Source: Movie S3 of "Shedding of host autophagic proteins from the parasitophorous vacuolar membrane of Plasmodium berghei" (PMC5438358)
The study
The authors use live imaging in mouse liver and in cultured cells to follow how host autophagy proteins, mainly LC3, behave around the malaria parasite Plasmodium berghei as it develops inside liver cells. The parasite lives within a parasitophorous vacuolar membrane (PVM), which extends into the host cytoplasm as a tubovesicular network (TVN).

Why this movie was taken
It is the late time point in a set of intravital recordings of different parasite ages. The liver of a living, anaesthetised gfp-lc3 transgenic mouse was exposed and imaged on a fast-scanning confocal microscope, 44 h after infection with P. berghei expressing mCherry. Red is mCherry in the parasite, a liver schizont at a mature stage; green is host GFP-LC3 in the hepatocyte. Single merged panel. Stated interval 2 s; the printed clock (min:s) runs from 00:00 to 06:36. Scale bar 10 µm.

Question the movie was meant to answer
At this late stage, where is host LC3 relative to the parasite surface and the host cytoplasm, and does its distribution change over several minutes?

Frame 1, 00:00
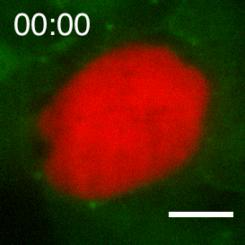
A single *Plasmodium berghei* liver schizont fills most of its host hepatocyte here, in a living mouse, 44 h after infection. The parasite grows and multiplies its nuclei inside a vacuole whose membrane, the PVM, is its border with host cytoplasm and extends outward as the TVN. Host LC3 is normally soluble until it is conjugated to lipid on autophagosomes. In other work on liver stages, LC3 is also attached directly to the PVM of young parasites, and that coat tends to be lost as they mature, probably partly by shedding into the TVN. The movie tests what remains of this response late on.

The schizont is already about 28 by 20 µm, with mCherry throughout its cytoplasm and no sign of separated merozoites, so it still reads as one intact multinucleate cell. GFP-LC3 is mostly weak and diffuse in the surrounding tissue, and no continuous LC3 rim marks the parasite surface. A few puncta remain, two of them close against one end of the schizont; these could be autophagosomes or LC3 on TVN membrane, since the PVM itself is unlabelled. On one flank, a small parasite lobe borders a pocket lacking both markers, possibly a host vacuole or lipid droplet.

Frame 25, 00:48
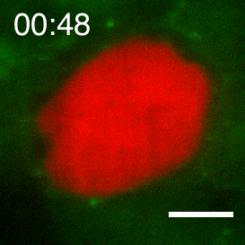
The host shows no new autophagy response against the schizont over these 48 s: GFP-LC3 stays weak and diffuse in the surrounding cytoplasm, and no continuous rim forms at the parasite surface. LC3 conjugation and autophagosome turnover generally take minutes, so this stretch mostly shows that the late, LC3-poor state is stable in the short term.

The liver itself moves. At 00:20, and again at 00:44, the schizont's area drops by nearly a fifth in one 2 s step, its mCherry dims, and both recover within about 4 s, so the tissue has probably shifted in depth. The liver of an anaesthetised mouse moves with each breath, every 1 to 2 s (PMC3313950), so views 2 s apart can catch different phases of breathing.

LC3 puncta follow these shifts. The one against the lower end is bright at 00:00, 00:22, 00:28 and 00:48, blurs out in the fullest sections between them and vanishes at 00:20. A cluster beyond the flank opposite the side lobe shows best in those fullest sections. Such repeated returns in the same place suit lasting structures passing through focus, rather than autophagosomes forming and being degraded. mCherry remains confined to the parasite, which argues that its plasma membrane is intact.

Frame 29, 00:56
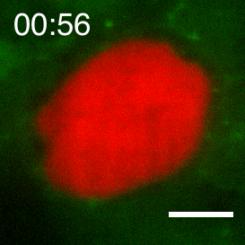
The host's LC3 distribution does not change in any lasting way over these 8 s: the hepatocyte cytoplasm keeps its weak, diffuse GFP-LC3, and still no rim forms on the schizont.

The LC3 punctum under the schizont's lower end loses half its brightness within 2 s and stays weaker, while the one beyond the opposite side dims in the same step but recovers 2 s later. A punctum near the notch looks a little sharper by the end, and faint ones appear along the neighbouring flank. An autophagosome would not be expected to lose and regain its LC3 that fast, so these structures are probably tilting through the optical section as the liver moves. The lower punctum also blurred and came back before 00:48, so its dimming now, as the section becomes slightly fuller, is poor evidence for LC3 release or lysosomal degradation. The notch persists with little change, so it is probably a real indentation of the parasite, perhaps against a host structure that carries neither marker.

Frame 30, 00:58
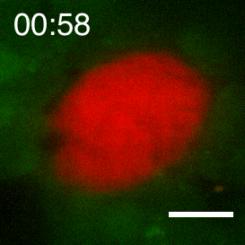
The liver has probably shifted with a breath, carrying the schizont to a different depth in the optical section, as at 00:20 and 00:44. In 2 s its outline shrinks from about 27 to 24 µm across, its mCherry dims, and the upper notch and small side lobe disappear. Parasite growth or contraction could hardly reshape so many sides at once, and host LC3 puncta vanish in the same step, so their loss is not evidence of autophagosome turnover.

The new section still shows no continuous LC3 rim, extending the LC3-poor finding to another level of the parasite surface. A faint punctum touches the lower flank, and a brighter GFP-LC3 patch lies several micrometres below. The pocket lacking both markers now cuts farther into the schizont, as a host vacuole or lipid droplet pressing on it would. The notch is evidently local in depth. A separate speck bright in both channels lies in a GFP-poor gap beyond the host cytoplasm, possibly a sinusoid. It may be an autofluorescent granule such as lipofuscin, in a sinusoidal or neighbouring liver cell, though parasite material carrying LC3 cannot be excluded.

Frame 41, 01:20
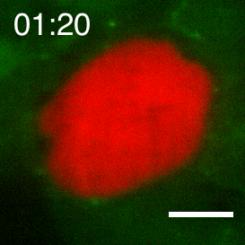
The schizont returns to its earlier profile within 4 s, with the small lobe, the notch and brighter mCherry all back, which supports reading the sudden shrinkage as the liver moving in depth. A smaller dip deepens from 01:08 to 01:10 and is gone by 01:12.

The LC3 punctum under the schizont's lower end is back by 01:02 and, apart from fading and drawing out at 01:08 and 01:10, remains to 01:20. Its earlier loss was therefore probably not LC3 release or degradation; this favours the focal explanation over turnover. It probably marks a lasting autophagic or TVN-associated structure held near the PVM. Other puncta, on the upper flank and beyond the notch, change with the section, so no formation or loss can be claimed. The parasite surface still lacks a continuous LC3 rim.

Inside the schizont, a thin, angled mCherry-poor band stays in place and looks sharper by 01:20. It may be an organelle or a plasma-membrane infolding, as occurs before merozoites form in other liver schizonts (PMC3164640), but neither is labelled.

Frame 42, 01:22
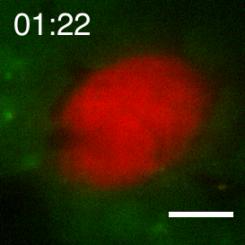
The liver has probably moved in depth again, since in one 2 s step the schizont's profile shrinks from about 27 to 23 µm across, its mCherry dims, and its notch and side lobe vanish. This resembles the 00:58 section: the deep pocket lacking both markers, the speck bright in both channels, the faint punctum on the lower flank and the GFP-LC3 patch below are all back. Their return after 24 s suggests lasting structures repeatedly carried through the focal plane, rather than new autophagosomes.

This level also shows several GFP-LC3 puncta or patches beyond the pocket side, the brightest about 8 µm from the parasite. They could be ordinary autophagosomes in this hepatocyte or a neighbour, as cell borders are unlabelled. The schizont surface still has no continuous LC3 rim.

The angled mCherry-poor band is no longer distinct, but a broader dim area now reaches the lower flank. It could be a surface infolding or an unlabelled organelle; one section cannot show that the parasite is dividing.

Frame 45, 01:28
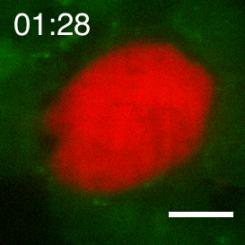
The liver has carried the schizont back to its fuller section, mostly within 2 s: mCherry brightens, and the lobe and shallow upper notch return. The shift finishes in stages. At 01:24 the speck bright in both markers is still visible, and the LC3 punctum under the schizont's lower end reappears only at 01:26. These structures therefore probably lie at different depths, and their order of appearance says nothing about LC3 recruitment.

By 01:28 that lower punctum looks drawn out into two adjoining spots about 1.5 µm from the parasite. It could be a short tubule, as on the TVN, two neighbouring autophagosomes, or one vesicle smeared by motion. Several other LC3 puncta form a loose row some 5 µm from the opposite flank, and could be autophagosomes gathered along an unlabelled hepatocyte border. The parasite surface still has no continuous LC3 rim.

Inside the schizont, the angled mCherry-poor band returns in the same place, so it is a lasting structure at this depth, though still unidentified.

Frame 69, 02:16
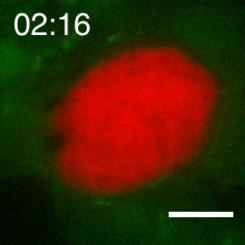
The host shows no lasting LC3 response over these 48 s, although the liver twice carries the schizont into its smaller section. At 01:46 and 02:04 its area falls by more than a fifth in one 2 s step. The LC3 punctum under the lower end vanishes, the one about 8 µm beyond the pocket returns, and the swap reverses within about 4 s, as expected if the two lie at different depths.

The lower LC3 punctum comes back in place after both dips, as a structure held near the PVM would. It is compact and nearly touches the schizont at 01:44 and 01:52, in fuller sections, but forms two adjoining spots a little over 1 µm away at 02:08 and 02:16, when the profile is slightly smaller. The doubled shape at 01:28 was therefore not a one-way elongation or division. A short TVN tubule, or two neighbouring autophagosomes, cut at different depths would explain it.

The schizont's upper notch deepens around 01:52 and is nearly gone by 02:16, when mCherry also dims, again fitting small shifts of the liver. LC3 puncta on the other flanks vary with these shifts, so the brighter one above the schizont at 02:16 is not evidence of a new autophagosome. No continuous LC3 rim appears, and mCherry stays confined to the parasite, with no separated merozoites.

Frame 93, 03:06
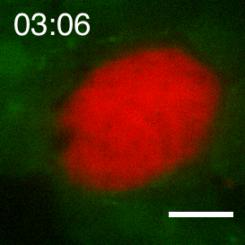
The host's LC3 stays in the same LC3-poor arrangement, and each LC3 punctum follows a depth in the tissue. The schizont shows its deep upper notch through most of the stretch to 02:40, and again at 02:58; LC3 puncta then recur above the parasite and beside its lower flank, and the one under its lower end is bright and fairly compact. At 02:26 the liver interrupts this: the schizont's area drops by a quarter in one step, the lower punctum vanishes and the puncta beyond the pocket appear, then the change reverses. From 02:42 to 02:56 the profile is mostly smaller, and the lower punctum is drawn out at 02:50, as at 02:16, and lost at 02:52. Its shape thus follows the section, which strengthens the case for a short TVN tubule or neighbouring autophagosomes cut at different levels, rather than active remodelling.

By 03:06 the liver has probably moved toward the smaller section again: mCherry dims, the notch nearly vanishes, the unlabelled pocket cuts deeper and the lower punctum is barely visible. The two-channel speck is back, stronger in the mCherry channel than at 02:52, when both were bright, so it remains unidentified. No continuous LC3 rim appears at any of these levels, and the parasite remains intact.

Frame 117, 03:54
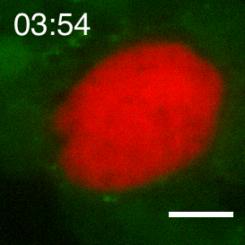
The host's LC3 distribution still does not change in any lasting way, but the liver makes its largest depth excursions so far. The schizont shrinks abruptly at 03:08, 03:26 and 03:48, about 20 s apart, and recovers within about 4 s each time. At 03:48 its area is barely half that of its fullest early view, and dim areas on two flanks leave it looking like masses joined by a bridge. The liver moves with breaths 1 to 2 s apart in anaesthetised mice (PMC3313950), so the slower rhythm may come from catching breaths once every 2 s, or from occasional deeper ones.

Host LC3 swaps with these depths. In all three dips the upper-flank row and the lower-end punctum are gone, while puncta beyond the pocket are bright. Between them the lower structure is bright at 03:22, 03:32 and 03:52 to 03:54, a fainter pair at 03:36 and 03:42, and lost at 03:34 and 03:38. It returns in place each time, which fits a tethered structure better than a newly made autophagosome.

Parts of the loose row of LC3 puncta about 5 µm from the upper flank survive the modest shifts at 03:38 and 03:46 but not the deep ones, so the row spans a limited depth. Its puncta neither gather on the schizont nor move toward it. No continuous LC3 rim forms, and the parasite remains intact.

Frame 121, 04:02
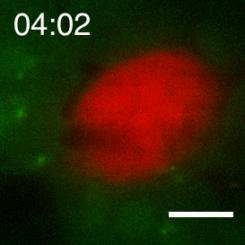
The liver shifts in depth again, slowly to 04:00 and then in one 2 s step, and brings back the folded outline seen at 03:48. The schizont's profile falls from about 26 to 22 µm across, its mCherry dims, and a dim groove now continues the pocket roughly 10 µm inward. mCherry in this groove is only about a quarter weaker than in the dimmer parasite mass beside it, so parasite cytoplasm probably lies just above or below, and the groove is no empty cleft. With a second dim area on the lower flank, the parasite again appears as masses joined by a bridge of cytoplasm. A host vacuole may press in here, or the schizont's membrane may be folding inward as it does before merozoites form. Neither is labelled, and the parasite is not seen dividing.

The LC3 structure under its lower end shows as two spots at 03:58 and is lost by 04:00, before the large step, so it probably spans little depth. Bright LC3 puncta return on the pocket side, one again about 8 µm away as at 01:22, which favours lasting structures over new autophagosomes. The parasite surface still lacks a continuous LC3 rim.

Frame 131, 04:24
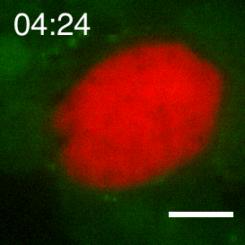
The schizont remains one continuous body, and the liver takes it through another full depth cycle. It stays in the small section at 04:06, merges into an almost uniform field of mCherry at 04:08, and is back in the small section by 04:12, with the dim groove and the masses that looked joined by a bridge at 04:02. The groove then fades through 04:14 to 04:20, with a slight deepening at 04:20, leaving only a small cleft beside the side lobe at 04:24. Such graded reversals within seconds fit the liver moving in depth past an indentation that tapers toward the fuller level. A host vacuole or a membrane infolding could still form it, but the parasite is not dividing here.

Host LC3 follows the same shifts. At 04:12 the puncta beyond the pocket are bright again, including the one about 8 µm away, and a small one touches the lower flank. The structure under the schizont's lower end returns at 04:24 as two spots, about 1.5 µm from the parasite. The row beyond the upper flank is clear at 04:08 and 04:24 but faint between, so it too depends on depth. The two-channel speck shows at 04:10 and from 04:14 to 04:20. No continuous LC3 rim forms.

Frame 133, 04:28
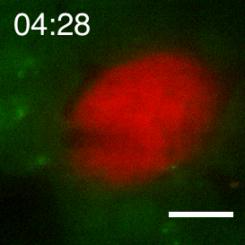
The liver again carries the schizont to its smaller section in a single step. Little changes up to 04:26, apart from a slightly larger mCherry-poor patch inside, but by 04:28 the profile has shrunk from about 26 to 23 µm and mCherry has dimmed. The dim groove again extends about 10 µm inward from the unlabelled pocket, with mCherry only moderately reduced along it and the parasite's cytoplasm continuous around its inner end, so this is still an indentation rather than division.

The LC3 pattern of this depth returns with it: the pair under the lower end and the upper row vanish, while puncta reappear beyond the pocket, one again about 8 µm from the parasite. A small punctum again touches the lower flank, much as at 00:58, 01:22 and 04:12. It is probably a second lasting structure near the PVM, either TVN membrane or an autophagosome. There is still no continuous LC3 rim. The two-channel speck is also visible, so it spans several depths.

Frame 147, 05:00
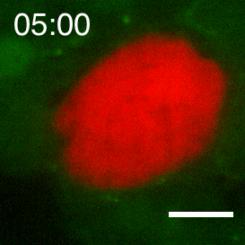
The host still makes no lasting LC3 response. The liver brings the schizont partly back by 04:34, dips to a dimmer, smaller section from about 04:48 to 04:54, and reaches the fullest view of this stretch by 05:00, about 27 µm across with the side lobe and deep upper notch restored.

LC3 puncta follow these levels. Those beyond the pocket are gone by 04:34, when the upper row returns. The pair under the lower end is clear at 04:42, lost through the smaller sections, faintly back at 04:58 and drawn out at 05:00, nearly 2 µm from the parasite. The two spots change in relative brightness between these views, as two neighbouring structures or the two ends of a short TVN tubule would if the section tilts slightly.

A rounded, diffuse GFP-LC3 patch about 6 µm across lies beyond the upper flank. It may be a hepatocyte nucleus, since GFP-LC3 often enters nuclei, rather than autophagic membrane. The schizont remains one body without a continuous LC3 rim.

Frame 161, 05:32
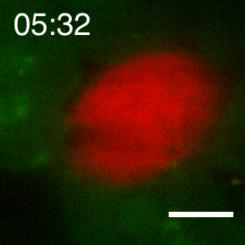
The host's LC3 response stays unchanged, and the liver takes the schizont through two more depth cycles. The first drifts slowly: the profile is smaller by 05:08, the upper notch flattens, the unlabelled pocket opens by 05:16, and the fuller profile is back from 05:18 to 05:26. By 05:28 the section is small again, and it stays so at 05:32, about 23 µm across and dim, with the dim groove back but the parasite's cytoplasm continuous around it.

The lower-flank LC3 punctum and one beside the pocket appear at 05:16 and again at 05:32, supporting lasting structures at this depth, and the spot about 8 µm away also returns. The structure under the lower end is bright and compact at 05:02, gone by 05:04, back as a clear pair at 05:18 and 05:22, and faint by 05:26. Repeated losses and returns within 2 s argue for focus rather than turnover. The compact form comes with the fullest profile and the pair with slightly smaller ones, so the two spots probably lie at slightly different depths.

At 05:20 and 05:26, upper-flank puncta form a small ring-like cluster, perhaps autophagosomes around an unlabelled organelle. No continuous LC3 rim forms on the schizont.

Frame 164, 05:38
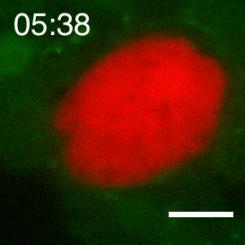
The liver carries the schizont back to its fuller section, and host LC3 again changes only with depth. Most of the shift happens in the first 2 s: by 05:34 mCherry brightens, the unlabelled pocket shrinks to a cleft and the LC3 puncta beyond it are gone. A smaller second step by 05:38 restores the deep upper notch, at about 27 µm across.

The LC3 structure under the schizont's lower end returns faintly at 05:36 and 05:38, drawn out and about 1 µm from the parasite. Its absence around 05:32 was therefore probably loss of focus, not turnover, although it is dimmer than in most earlier fuller views. The upper-flank LC3 row is clear at 05:34, fades, and is partly back by 05:38. The diffuse, rounded GFP-LC3 patch beside it also returns, consistent with a hepatocyte nucleus. No continuous LC3 rim forms, and the parasite remains one body.

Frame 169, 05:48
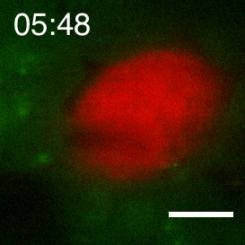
The LC3 structure under the schizont's lower end regains its brightness by 05:40, so its dimness at 05:38 was not progressive LC3 loss. It is compact at 05:40, a pair at 05:42, and compact and nearly touching the parasite at 05:44. Such changes within seconds suit a short TVN tubule or neighbouring autophagosomes cut at slightly different angles. It fades by 05:46, just before the liver makes its large shift.

By 05:48 that single step has reduced the schizont's profile from about 26 to 23 µm, dimmed mCherry and brought back the groove that runs roughly 10 µm inward from the unlabelled pocket. mCherry in the groove is reduced rather than absent, and parasite cytoplasm is continuous around its inner end. The LC3 puncta beyond the pocket return, including the one about 8 µm away, as does the one touching the lower flank. A faint spot on that flank at 05:40 and 05:42 hints that this last structure may extend into the fuller level. The host still forms no continuous LC3 rim.

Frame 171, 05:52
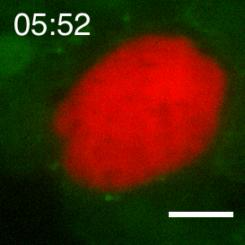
The liver has carried the schizont back toward its fullest section, and host LC3 again changes with depth rather than through new autophagy. The first 2 s account for most of the shift: by 05:50 mCherry is brighter, the unlabelled pocket has shrunk to a cleft, and the LC3 puncta beyond it are gone. By 05:52 the side lobe and shallow upper notch are clear, at about 26 to 27 µm across.

Two LC3 puncta stand out beyond the upper flank at 05:50, while the structure under the schizont's lower end is barely visible. By 05:52 the latter is bright, with a faint tail, about 1 µm from the parasite, and the upper puncta are weaker. These sets therefore probably lie at different depths, and the lower one again outlasts its disappearance. A weak spot on the lower flank at 05:52 mildly supports the idea that the structure there spans both levels.

The schizont surface still carries no continuous LC3 rim.

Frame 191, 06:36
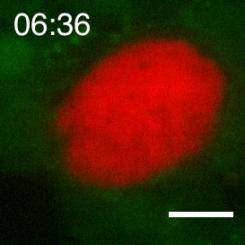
The host ends the recording as it began, with weak, diffuse GFP-LC3 in the cytoplasm, scattered puncta and no continuous LC3 rim on the schizont. The liver moves through smaller depth cycles here: the profile is full at 06:06, reduced and dimmer at 06:14, fullest at 06:34, and about 26 µm across with a shallow upper notch at 06:36.

The LC3 structure under the schizont's lower end is paired at 05:58, compact and nearly touching at 06:06, lost at 06:14, then back as a pair from 06:16 and bright and compact again at 06:24. It is blurred out at 06:34, as in the fullest early sections, and only a smear at 06:36 in a slightly smaller one. It thus comes into focus over a narrow range of depth, and its faintness in the last view does not show LC3 loss. Upper-flank puncta brighten at 06:20 and 06:36 without approaching the parasite.

Over 6.5 min, then, the movie shows a stable, LC3-poor parasite surface. It cannot show whether an earlier coat was shed, and the schizont remains one body.

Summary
A mature *P. berghei* liver schizont fills much of a hepatocyte while the host mounts no visible new autophagy response against its surface. In other work, LC3 is lipidated onto the PVM of young parasites, and surviving parasites then shed that coat into the TVN (PMC5995216). Here, at 44 h, GFP-LC3 is weak and diffuse in host cytoplasm, with scattered puncta and no continuous rim, from 00:00 to 06:36.

The large, rapid changes are reversible. The schizont's profile drops abruptly throughout the recording, often about 20 s apart (for example 00:20, 00:58, 01:22, 02:26, 03:26, 04:02, 05:48; deepest at 03:48), then recovers within seconds, probably because breathing moves the liver in depth. LC3 puncta change with it: one set recurs in fuller sections and another in smaller ones, so most are probably lasting structures. mCherry stays confined to the parasite, which remains one body with no separated merozoites, although smaller sections reveal a groove in it.

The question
The movie answers partly. Host LC3 is mostly diffuse in the cytoplasm, with puncta near the parasite (00:00, 03:54) and others several micrometres away (01:22, 05:32). GFP-LC3 at the parasite's edge is about 0.85 of that in the cytoplasm beyond, with no peak. In a 30 h schizont imaged in the same kind of mouse, it is about 1.6 to 1.8 times the cytoplasm, with large bright TVN clusters, none of which appear here. No lasting redistribution is seen between 00:00 and 06:36. The result is clear for a bright rim, but a weak or patchy coat could be missed. Depth shifts, and a slow drift of the average section, also hide slow turnover of individual puncta. Without PVM or TVN labels, LC3 cannot be assigned to those membranes, and one late recording cannot show when or how an earlier coat was lost.

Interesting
1. A groove reaches roughly 10 µm into the schizont in smaller sections (03:48, 04:02, 05:32). Its mCherry is only about a quarter below that of the dimmer mass beside it, so it is probably shallow in depth rather than an empty cleft. It could be a host vacuole or lipid droplet pressing in, or membrane infolding before merozoite formation. Its recurrence is near certain, its identity unknown. Fast z-stacks with PVM, parasite-membrane and lipid markers would distinguish these.

2. An LC3 structure under the lower end recurs from 00:00 to 06:24, usually within 2 µm of the parasite. It tends to be compact in fuller sections, paired in slightly smaller ones and absent at both extremes, so it probably has two parts at different depths. It may be a TVN tubule or neighbouring autophagosomes; tethering is moderately likely. A TVN marker such as UIS4, plus lipidation-deficient GFP-LC3 (G120A), would test whether it is lipid-bound LC3 on TVN.

3. Diffuse GFP-LC3 is weaker beside the upper flank than about 5 µm away, by roughly a third (00:00, 03:54, 06:36). Thin, organelle-crowded host cytoplasm, lower host LC3, or a brighter neighbouring cell could explain this. Confidence is low. Cell-border and ER labels, with free GFP as a control, would help.

